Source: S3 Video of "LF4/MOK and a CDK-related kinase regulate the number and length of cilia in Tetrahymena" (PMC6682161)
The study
The authors use the multiciliated single-celled ciliate Tetrahymena thermophila, which carries oral cilia and longitudinal rows of locomotory cilia, to study LF4A, a kinase from a family linked to cilium length control. They remove or overproduce it and examine cilia and intraflagellar transport (IFT), the motor-driven movement of protein trains between the base and tip of a cilium.

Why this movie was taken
It is the overexpression case, to be compared with a similarly Cd2+-treated wild-type cell carrying the same reporter (S2 Video). One live cell is filmed by total internal reflection fluorescence microscopy (TIRFM), which shows only what lies near the coverslip. It expresses GFP-DYF1, a tagged IFT protein, and overproduces GFP-LF4A after 3.5 h in Cd2+, which switches on the inducible promoter. Both proteins carry GFP, so the single grey channel cannot separate them by colour. Single panel; playback is 3 times real time; frame interval and scale are not given.

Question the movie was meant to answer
How does IFT in the cilia behave, in speed and number of moving particles, when LF4A is overproduced?

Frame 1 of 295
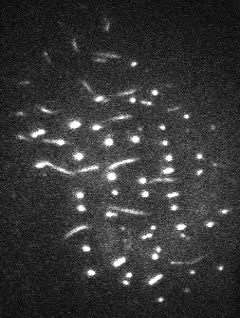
This is the ventral or lateral surface of a living Tetrahymena pressed near the coverslip, where locomotory cilia arise from basal bodies set in longitudinal rows. In cilia generally, kinesin-2 carries IFT trains along the axoneme's doublet microtubules to the tip, delivering tubulin and other cargo, and dynein-2 brings them back. DYF1, an IFT-B subunit, rides on these trains. LF4/MOK kinases restrain ciliary length in other organisms, so excess LF4A may act by altering how many trains enter or how fast they run. The movie will test this.

At this moment the cell still bears cilia: curved, thin GFP-positive shafts lie flat within the evanescent field, some lit almost continuously and others brighter in one segment. Many compact, very bright spots line up in rows along the cell, which fits GFP protein pooled at the ciliary bases, where IFT trains normally assemble. Some could instead be short cilia, or cilia seen end-on that leave the field. The shared GFP tag leaves open how much of this is DYF1 and how much is overproduced kinase. Shaft length is also uncertain, since only parts near the glass show. A single frame cannot reveal train movement, so IFT speed and frequency remain to be seen.

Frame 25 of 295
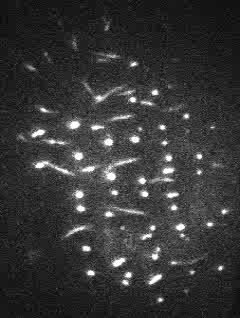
One pinned cilium, the short shaft above the far-left spot, carries a bright GFP patch away from its inner end. The patch starts at that end, stays put for roughly the first ten frames, then moves outward to about mid-shaft while the shaft itself holds its line. This is what a slow IFT train, or a cluster of trains, would look like. The shared tag does not say whether it is DYF1 or kinase, and without a visible base the direction is unsettled.

Most other cilia stay pinned against the coverslip, and the rows of bright spots keep their positions, as fixed pools at ciliary bases would, though stationary short cilia would look similar. The spots are bright enough to saturate the display, so modest changes in their content would not show.

Near the upper left of the cell, a spot with one short shaft abruptly gains a second, lit along much of its length at once. A cilium there probably dropped into the evanescent field, since assembly would be far slower. Faint segments at the cell's edge also appear and disappear, fitting small ciliary movements.

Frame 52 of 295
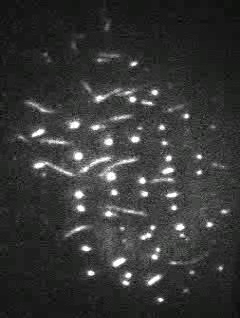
GFP cargo keeps moving inside pinned cilia. In the short shaft above the far-left spot, the patch seen earlier continues to the outer end by about frame 35 and then fades into a nearly even shaft, all without a change in the shaft's line. A small cilium toward the upper right behaves similarly: from about frame 38 a bright patch slides down the shaft toward its inner end and is collecting there by frame 52. Both fit IFT-like transport of DYF1 or kinase better than tilting.

Two cilia on the cell's left side, by contrast, come to lie flatter against the glass. In the central-left one a short bright segment first lengthens along a straight line; at about frame 49 a curved outer half lights up all at once and the whole shaft changes angle. Farther toward the upper left, a cilium with one bright patch is briefly lit along a longer stretch. Assembly would have to be implausibly fast, so these shafts settled into the evanescent field, and a short lit segment is not reliable evidence of a short cilium.

The presumed basal pools hold position.

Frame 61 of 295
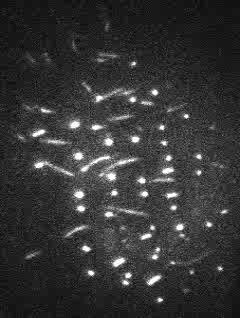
The cilium at the upper left edge, which had just settled flat, now partly leaves the coverslip. Within the first few frames its outward half fades while the half nearer the cell body stays lit as a short bright segment. By the end a faint outer stretch has returned along much the same line. Loss and return this quick fit a shaft tilting out of the evanescent field and back, and argue against disassembly. At the lower left margin, another cilium segment appears late, also without visible growth from a base, so it probably swung into view.

The central-left cilium keeps its outline while GFP gathers into a more compact bright patch at its lower end, as IFT protein pooling before or after a run would. In the small upper-right cilium the inward-moving patch finishes its run and rests at the inner end as a compact spot.

The rows of presumed basal pools hold position. No new particle sets out along the steady shafts, but this interval is shorter than the earlier patch needed to cross its shaft, so that absence says little about how frequent IFT is.

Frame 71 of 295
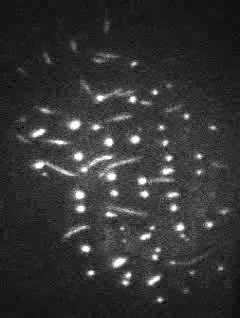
A discrete GFP particle leaves the lower end of the central-left cilium and starts along the shaft. From about frame 62 it separates from the compact spot at that end and moves steadily toward the upper end, and by frame 71 the spot stands apart with the particle farther along. The shaft barely moves, so tilting does not explain it. This is how an IFT train departs from a local pool. Neighbouring shafts on this part of the cell extend from row spots toward the same side as this particle travels, so the lower end is probably the base and the run probably anterograde, although no persistent row spot marks that end.

The spot keeps most of its brightness, so only part of the pooled GFP left. Whether the particle carries DYF1, LF4A or both cannot be told with one tag.

In a neighbouring cilium farther left, the bright stretch becomes concentrated toward one end without a resolvable particle. At the cell's margin the lower-left segment fades within a few frames and the outer part of the upper-left edge cilium is mostly lost, as swinging and tilting cilia would. The rows of presumed basal pools persist.

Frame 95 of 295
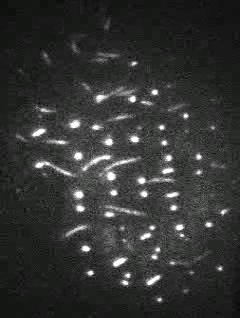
The central-left cilium finishes one transport run and begins another. The particle that set out earlier reaches the upper end at about frame 92, having taken some 30 frames to cross the shaft. Before it arrives, a second, brighter particle leaves the lower-end spot at about frame 86 and is roughly a third of the way along by frame 95. The dim gap beyond the spot fills as this cargo moves through it. Two successive departures from the same place, in the same direction, along a shaft that holds its outline, are strong evidence for IFT-like movement of DYF1 or kinase, and make the spot a loading or staging pool.

The spot is dimmer after the second departure, as a pool that gave up cargo would be.

The neighbouring cilium to its right goes from a fuzzy, briefly doubled lower end to a single sharp shaft and shows no clear particle, so its change is more likely a small shift in position. Most row spots persist, as stable basal pools would. Excess LF4A has therefore not stopped transport in every cilium, but traffic is unevenly shared among them.

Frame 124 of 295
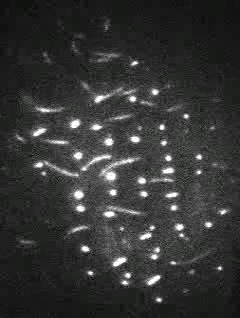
IFT-like traffic continues in the central-left cilium. The second particle reaches the upper end at about frame 115, and a third leaves the lower-end spot at about frame 101 and is well past mid-shaft by frame 124. All three runs go the same way, and a smaller spot remains at the starting end throughout, so this end works as a pool that is drawn on repeatedly. I see no clear return run, so retrograde trains may be too faint to resolve or may travel while out of the evanescent field.

In the long cilium attached to the far-left spot, a bright patch appears at its inner end from about frame 120. Beside that spot, a faint dot brightens without moving, which could be IFT protein or kinase accumulating at a base, or that site coming nearer the coverslip.

Other changes are movement. The upper-left flat cilium becomes lit along a longer stretch, spreading over many frames, probably as more of it settles. The curved shaft at the lower left of the cell is shorter by the end, probably because part of it lifted off. Margin segments appear, vanish and return. Most row spots hold position.

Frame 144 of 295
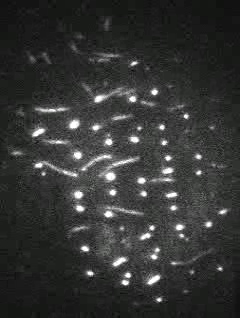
The third particle completes its run along the central-left cilium, merging with the bright upper end at about frame 140, some 40 frames after it departed. Its crossing was steady and the shaft stayed in place, so it fits an IFT train carrying DYF1 or kinase. The small spot at the lower end persists, and no new particle leaves it before frame 144, so departures are irregular rather than continuous.

In the long cilium attached to the far-left spot, the patch at the inner end stays bright and creeps only slightly toward the spot. That could be cargo stalled or turning around at the probable tip, or that end pressing on the glass.

The upper-left flat cilium is lit along a longer stretch, with small bright segments that shift without a steady course. Changes in contact with the glass explain those at least as well as cargo.

At the left margin cilia keep moving through the evanescent field: one segment changes angle, vanishes and ends up lying lower along the edge, and the lower-left segment is lost within a few frames. Row spots persist.

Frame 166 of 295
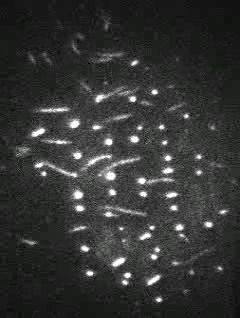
The central-left cilium sends off what remains of its lower-end pool. At about frame 150 the bright spot that had persisted there leaves as a single compact particle and moves steadily up the shaft, reaching roughly its middle by frame 166. No spot of comparable brightness stays behind, and the shaft behind the particle is dimmer. Because the particle can be followed continuously and the shaft barely shifts, transport explains this better than lifting. It is the fourth run in the same direction, and the only one to empty the pool.

Right of centre, a short bright patch forms in the near part of a shaft at about frame 153 and slides toward the neighbouring row spot, filling the gap between them. This may be cargo returning to a base, which would make it retrograde, though it is brief and faint enough that the shaft settling onto the glass remains possible.

The small far-left dot stays brighter in place, fitting a local pool or closer contact. At the left margin, cilia keep swinging: the lower-left segment comes and goes more than once and the one above it ends as a diffuse smear, so some motility survives excess LF4A.

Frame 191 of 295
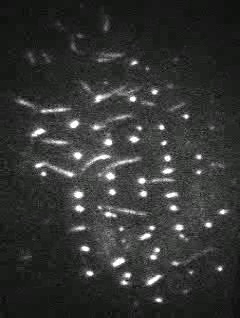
The fourth particle finishes its run in the central-left cilium, joining the bright upper end at about frame 184 after roughly 35 frames. The lower part of the shaft, now without its pool, stays dim, and no further particle sets out. The supply at that end therefore seems exhausted or out of view. The upper end remains bright, as cargo collecting at the probable tip would leave it.

In the lower-central cilium, a compact dot separates from the left end of the shaft early in the interval, moves a short way outward and then stops. It could be a small cargo accumulation in a stretch of cilium just above the glass, or part of the shaft newly lowered onto it. In the long cilium at the far left, the bright inner-end patch creeps slowly toward the far-left spot, much slower than the particles in the central-left cilium.

The gap between the right-of-centre shaft and its row spot partly reopens, as expected after a patch has passed through or if contact changed. Cilia at the left margin keep swinging: a smear sharpens briefly into a shaft, and a different cilium appears beside the upper-left flat one much too abruptly for assembly. Most row spots persist.

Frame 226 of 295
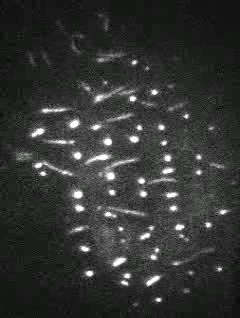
Transport pauses in the central-left cilium: no new particle leaves its lower end, and GFP stays concentrated in the upper part. The dim lower stretch is then lost altogether and the visible shaft straightens. Because its outline changes, that last step is probably the lower shaft lifting off the glass rather than cargo leaving.

In the short shaft above the far-left spot, a small bright dot appears at the inner end at about frame 222, beyond the stretch lit before. It marks either newly accumulated IFT protein or kinase, or that end touching down. The long shaft's creeping patch fades at about frame 215 before it has gone far.

In the upper-middle cilium attached to a row spot, the spot first swells toward the shaft, at about frames 200 to 213, and a faint brightening then moves outward along the shaft until about frame 225. A train leaving a basal pool would look like this, but the signal is weak.

The lower-central dot stays in place and bright, so it is not a passing train. Margin cilia keep swinging, one beside the upper-left flat cilium appearing and vanishing more than once, which suggests residual beating. Row spots persist.

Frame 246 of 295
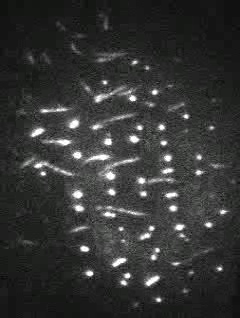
The short pinned cilium above the far-left spot starts a large transport run. The small dot at its inner end brightens and thickens, then leaves that end and moves outward, so that by frame 246 it forms a broad bright patch set well back from a dim, tapered end. The rest of the shaft keeps its line to within its own width, so the patch is travelling along the cilium rather than a contact point rolling under it. Its size suggests several IFT trains, or kinase, moving together. If this cilium is oriented like its neighbours, which extend inward from row spots, the inner end is the tip and the run is retrograde, but its own base is not visible.

Two other shafts, one right of centre and one in the upper middle, become continuous with neighbouring bright spots as the gaps fill. This again supports those spots being ciliary bases, with the proximal shaft settling into the evanescent field. The central-left cilium stays quiet.

Margin cilia still swing: one beside the upper-left flat shaft appears only briefly, and the far-left smear vanishes before returning as an angled shaft. Most row spots are unchanged.

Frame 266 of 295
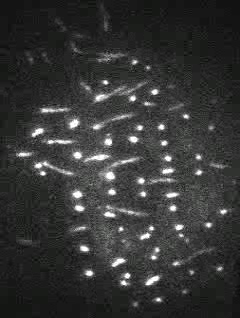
The GFP patch in the short pinned shaft above the far-left spot keeps moving outward, passing mid-shaft and nearing the outer end by frame 266, while GFP spreads into a nearly even band behind it. Some 40 frames separate its departure from this point, a pace like that of the particles seen earlier in the central-left cilium. The shaft still holds its line, so this is a transport run of IFT protein or kinase, and the spreading suggests that part of the cargo is dropped or lags behind. Its probable direction, from tip to base, rests only on how neighbouring cilia are oriented.

In the long cilium attached to the far-left spot, a faint particle appears near the inner end at about frame 260 and has begun to move toward the spot. Movement toward a row spot would be retrograde.

The cilium at the far-left margin flattens into a bright segment, fades, vanishes and returns at nearly the same place, supporting repeated swinging. In the upper middle, one of two crossing shafts lights up farther outward while changing angle, as settling predicts. The right-of-centre shaft separates again from its row spot. Most row spots persist.

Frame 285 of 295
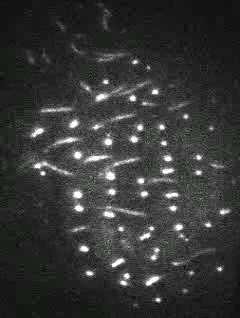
The short pinned cilium above the far-left spot completes its run and then bends. The moving patch reaches the outer end within the first few frames and merges into an evenly lit, still straight shaft. Only from about frame 275 does the outer half taper, dim and swing toward the cell's lower end, leaving a curved shaft with a faint tail and most signal toward the cell's interior. The bending came after the patch had crossed the shaft, so it cannot account for that movement, but it does explain the later loss of outer signal.

In the long cilium attached to the far-left spot, the faint particle moves steadily toward that spot, covering much of the shaft by frame 285. If the row spot is the base, this is a retrograde train, dimmer than the large patch in the short cilium.

A longer cilium just above the short one becomes separated from the bright spot at its lower end as a dim gap opens. The spot does not travel, so a shaft arching off the glass fits best there. At the left margin, cilia still swing: one vanishes, returns as a smear and then an angled shaft, and fades again. Most row spots persist.

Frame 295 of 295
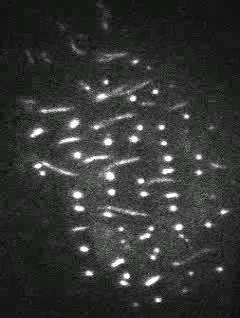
The faint particle in the long cilium nears the far-left spot and is lost in the bright signal there at about frame 292, ending the last visible transport run. Its arrival at a row spot is what a retrograde train returning to a basal pool would do, though its faintness leaves this less certain than the runs in the central-left and short cilia.

The short shaft above the far-left spot loses its faint outer tail, leaving a short bright segment. No particle accompanies the loss, and the shaft was already bending, so further lifting off the glass is likelier than disassembly. Just above it, the longer cilium rejoins the bright spot at its lower end as the gap fills, again without a moving particle. At the margin, one cilium appears beside the upper-left flat shaft and blurs, while the lower-left segment returns, shifts and is lost.

Most row spots persist, as stable basal pools would. The cell ends with IFT-like movement still possible under excess LF4A, but seen in only a few of its exposed cilia and, within those, as separate runs with quiet stretches between. Without a frame interval and scale, their speed cannot be given in absolute units.

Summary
IFT trains normally assemble at a cilium's base, run to the tip on kinesin-2 and return on dynein-2; basal pools of IFT protein are also reported in Tetrahymena (PMC5451262). This cell, overproducing GFP-LF4A, combines a largely stationary pattern with a few clear transport runs. Rows of very bright spots, probably basal pools, persist from frame 1 to 295, some extended into short rods.

In the central-left cilium, four particles leave a pool at the lower end and cross the shaft one after another (about frames 62–92, 86–115, 101–140 and 150–184). The last empties the pool, and none follows. In the short shaft above the far-left spot, a bright patch travels outward twice (about frames 12–35 and 223–267). Both shafts hold their line during these runs; the short one bends only afterwards, from about frame 275. Fainter runs toward an end or row spot occur in three other cilia (about frames 38–55, 153–168 and 260–292). Abrupt lengthening or loss of whole segments (frames 19, 49, 124, 295) and swinging at the margin reflect cilia entering and leaving the evanescent field.

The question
The movie answers this partly. IFT-like movement persists when LF4A is overproduced, but is sparse: one cilium shows four runs, the short cilium two, a few others one each, and most exposed shafts none that I can resolve. In the wild-type cell (S2 Video), the same kind of kymograph shows moving particles in nearly every readable shaft, often several, and the shafts look beaded with them. Fewer moving particles per cilium is therefore supported for these two cells. Reduced speed is not: crossing a shaft takes about 30–45 frames here, and the tracks are not clearly slower per frame than in the wild type. Neither movie states its scale or frame interval, so I give no absolute speed. The shared GFP tag means a moving particle could carry DYF1, kinase or both, static kinase could hide faint trains, and dim shafts are read less well. Fewer runs agrees with Chlamydomonas, where loss of LF4 raises IFT entry (PMC7017341); in mammalian cells MOK overexpression left IFT speed unchanged (PMC4171540).

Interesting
1. Transport in the central-left cilium comes from a pool that is drawn down and then gone (frames 62–184). Neighbouring shafts extend from row spots in the same sense, so these runs are probably anterograde, but no lasting row spot marks the base. Moderate confidence; test with a basal-body marker and a differently coloured DYF1.

2. The short-shaft patches (frames 12–35, 223–267) are large and bright compared with most moving particles. They could be clustered trains released together, probably retrograde by the orientation of neighbours. The movement is clear, its direction relative to the base is not; test with a tip marker.

3. Short, bright rods lie among longer, dimmer shafts, notably toward the cell's lower end. They could be short cilia packed with IFT protein or kinase, or just the lit parts of longer ones. Low confidence; measure length with an axoneme label in fixed cells.

4. Some faint or undetected sites become bright fixed spots: beside the far-left spot (faint at frame 61, brighter by 141), between rows in the upper middle (throughout, brightest at the end), and above the upper-middle shafts (by frame 241). Bases may be loading protein, or coming nearer the glass; test with FRAP.

5. Margin cilia keep swinging, so some motility probably survives. Moderate confidence, since fluid could drag them; test with high-speed imaging of free cells.

